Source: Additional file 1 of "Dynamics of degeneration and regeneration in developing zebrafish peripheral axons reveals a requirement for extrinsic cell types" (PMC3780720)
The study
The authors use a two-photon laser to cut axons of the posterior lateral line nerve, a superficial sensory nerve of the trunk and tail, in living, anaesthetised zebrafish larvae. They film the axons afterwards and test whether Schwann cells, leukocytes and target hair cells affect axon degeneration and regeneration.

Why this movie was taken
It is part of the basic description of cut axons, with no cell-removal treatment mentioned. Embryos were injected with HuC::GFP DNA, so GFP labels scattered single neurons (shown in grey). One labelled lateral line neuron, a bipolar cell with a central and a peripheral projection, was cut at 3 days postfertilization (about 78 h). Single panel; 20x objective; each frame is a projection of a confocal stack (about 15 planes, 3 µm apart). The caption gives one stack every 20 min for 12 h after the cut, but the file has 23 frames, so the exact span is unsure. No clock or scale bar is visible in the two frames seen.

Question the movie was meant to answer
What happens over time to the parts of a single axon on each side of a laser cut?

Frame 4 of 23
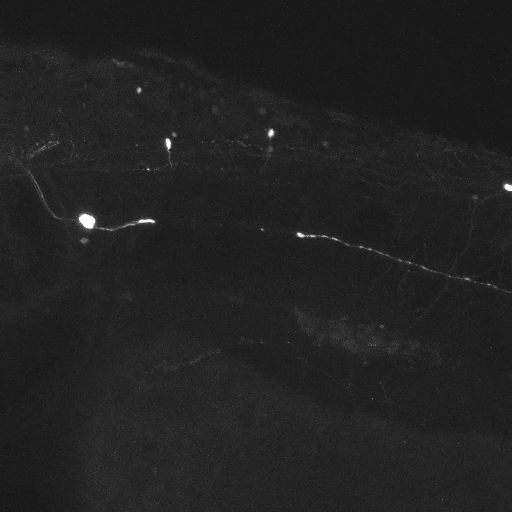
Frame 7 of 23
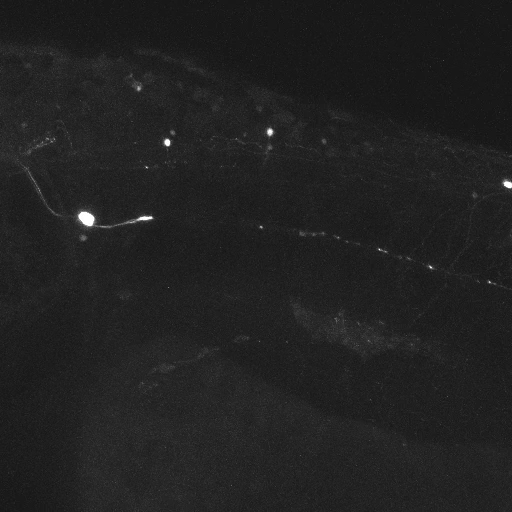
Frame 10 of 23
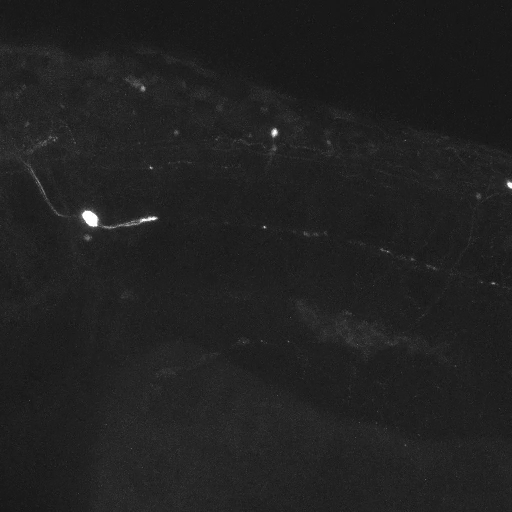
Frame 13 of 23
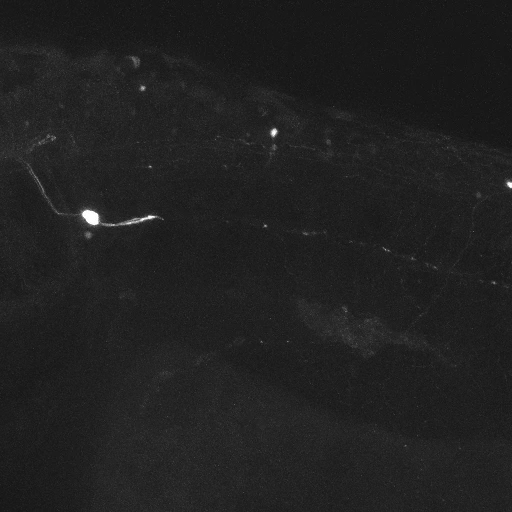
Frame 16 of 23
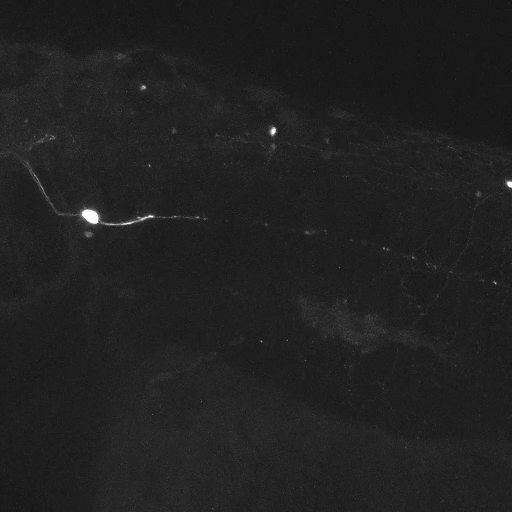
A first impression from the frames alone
Stump tip empties and shaft brightens just before outgrowth. Seen: the stump has a bright swollen tip through about frame 8. The tip then becomes less compact while the shaft behind it brightens (frames 9-11). A thin process appears in frame 12, partly withdraws in frame 13 and grows persistently from frame 15. Inference: the swelling may be a store whose contents are redistributed as transport polarity or microtubule order is restored, so tip deflation could predict growth onset. The sequence is clear, but it is a single axon.

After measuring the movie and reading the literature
Cut axon's end shrinks, second strand appears briefly
In one cut nerve fibre in a fish larva, the swollen end shrank and the fibre behind it brightened before regrowth, but about half of that brightening was a short second strand beside the fibre, which later disappeared; whether it was a sprout or an uncovered fold is not settled.

One lateral-line sensory neuron is cut and its stump is followed to regrowth; all that follows rests on that 1 axon. The first reader saw the swollen tip lose its brightness and the shaft behind it brighten just before outgrowth. The sequence is there. Saturated tip pixels fall from about 20 to 3-6 by frames 11-14, the tip sum falls from 13.2k to 9.9k, and the shaft rises from 8.1k to 14.1k at frame 13. A thin process appears at frame 12, shortens slightly, and grows on from frame 15. "Empties" is too strong: most of the tip's loss comes during growth, and the shaft starts to brighten before the tip sum drops. The neuron's central axon and a neighbour stay steady, against bleaching.

Closer up, the brightened shaft is two strands in frames 9-15. About half of the gain lies in a short second strand above the main one; the rest is real brightening of the main shaft. From about frame 15 the second strand shortens from its soma side to a hook joined near the old swelling, and it is gone by frames 20-21.

What is this strand? I tested for backward growth and did not find it: it appears at nearly full length in one 20-minute interval. A short doubling is also present in frame 1, and the cell body's orientation shifts by about 10 degrees at frame 8, so a fold already there may have been uncovered. A temporary recurrent sprout fits the free soma-side end and the later loss, and I hold it slightly more likely than a fold (45% against 35%). Stored contents passing back along the shaft may contribute. Microtubule order and transport are untested, the saturated tip prevents a balance of signal, and one axon cannot show that a shrinking tip predicts growth.

None of 5 other movies contains a single-axon stump. In the copper-treated nerve (S8) neurites loop at the stump (also Figure 6E). In S2 brightening behind the tip builds within 2 h without outgrowth, against shaft brightening as a growth signal.

The source text read, Figures 1, 6 and 7 and Additional files 3 and 5 do not report it. Sprouts that extend and retract before one persists are described for zebrafish motor nerves (PMC6008306), and exploring, pausing leaders for this nerve (PMC4214607). This is one example of a known kind of stump remodelling, with an unresolved detail.

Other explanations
(1) First reader: stored contents redistributed along one shaft through restored transport or microtubule order. For: the main strand itself rises about 60% and the near-soma shaft about 25% while the tip dims. Against: half of the local gain is a separate strand; the shaft rises before the tip sum steps down; no marker. May contribute (about 25%); the microtubule part is untestable here.
(2) Fold or loop from dieback, uncovered by loosening, rotation or focus. For: f1 double, abrupt appearance, soma angle shift at f8, slightly narrower central axon at f13-16. Against: later free soma-side end and disappearance; total stump signal rises (28.7k to 32.7k). About 35%.
(3) Axon of the dim neighbouring neuron. For: it lies just below the soma. Against: that cell is dim and flat while the strand is bright and transient. About 10%.
(4) Bleaching, gain or global defocus as the cause of the whole sequence: below 5%.
(5) New GFP supplied from the soma: plausible for the lasting near-soma rise; cannot explain the second strand.

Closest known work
PMC6008306 (passages read), nearest: zebrafish motor nerve; 2-6 sprouts from the proximal stump extend and retract from about 9 h before one stabilises as pioneer about 11 h. Same: transient processes before one persists. Differs: motor nerve; passages do not describe a shrinking swollen tip or a strand along the parent axon.
PMC4214607 (passages read): same lateral-line nerve; regrowing axons explore, a leader often stops and another takes over; without Schwann cells axons extend and retract. Differs: stump tip and backward strand not described in the passages.
PMC4457030 (passages read): proximal and distal ends retract after laser cut, growth cones alternate growth and retraction with Schwann processes.
PMC7382949 (passages read): single lateral-line axons regrow past distal pieces.
PMC6396928, PMC6531543, PMC5561650: openings only. Cajal and Perroncito recurrent fibres, and bulb versus growth-cone microtubule work: memory only, untested.
Left as new: only the time order tip dimming, temporary second strand, persistent growth in one axon.

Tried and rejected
Bleaching, gain, duplicated frames, gross drift: rejected. Fixed-column sums alone mixed strands and tip, replaced by peak counts and straightening. Tip-to-shaft conservation: not valid, tip saturated. Progressive backward growth: tested, not found. Rotation or focus as helper: not excluded. Replication in S2, S4, S6, S8, S13: no second single-axon stump. The bump at f22-23 (x~165) was not pursued.

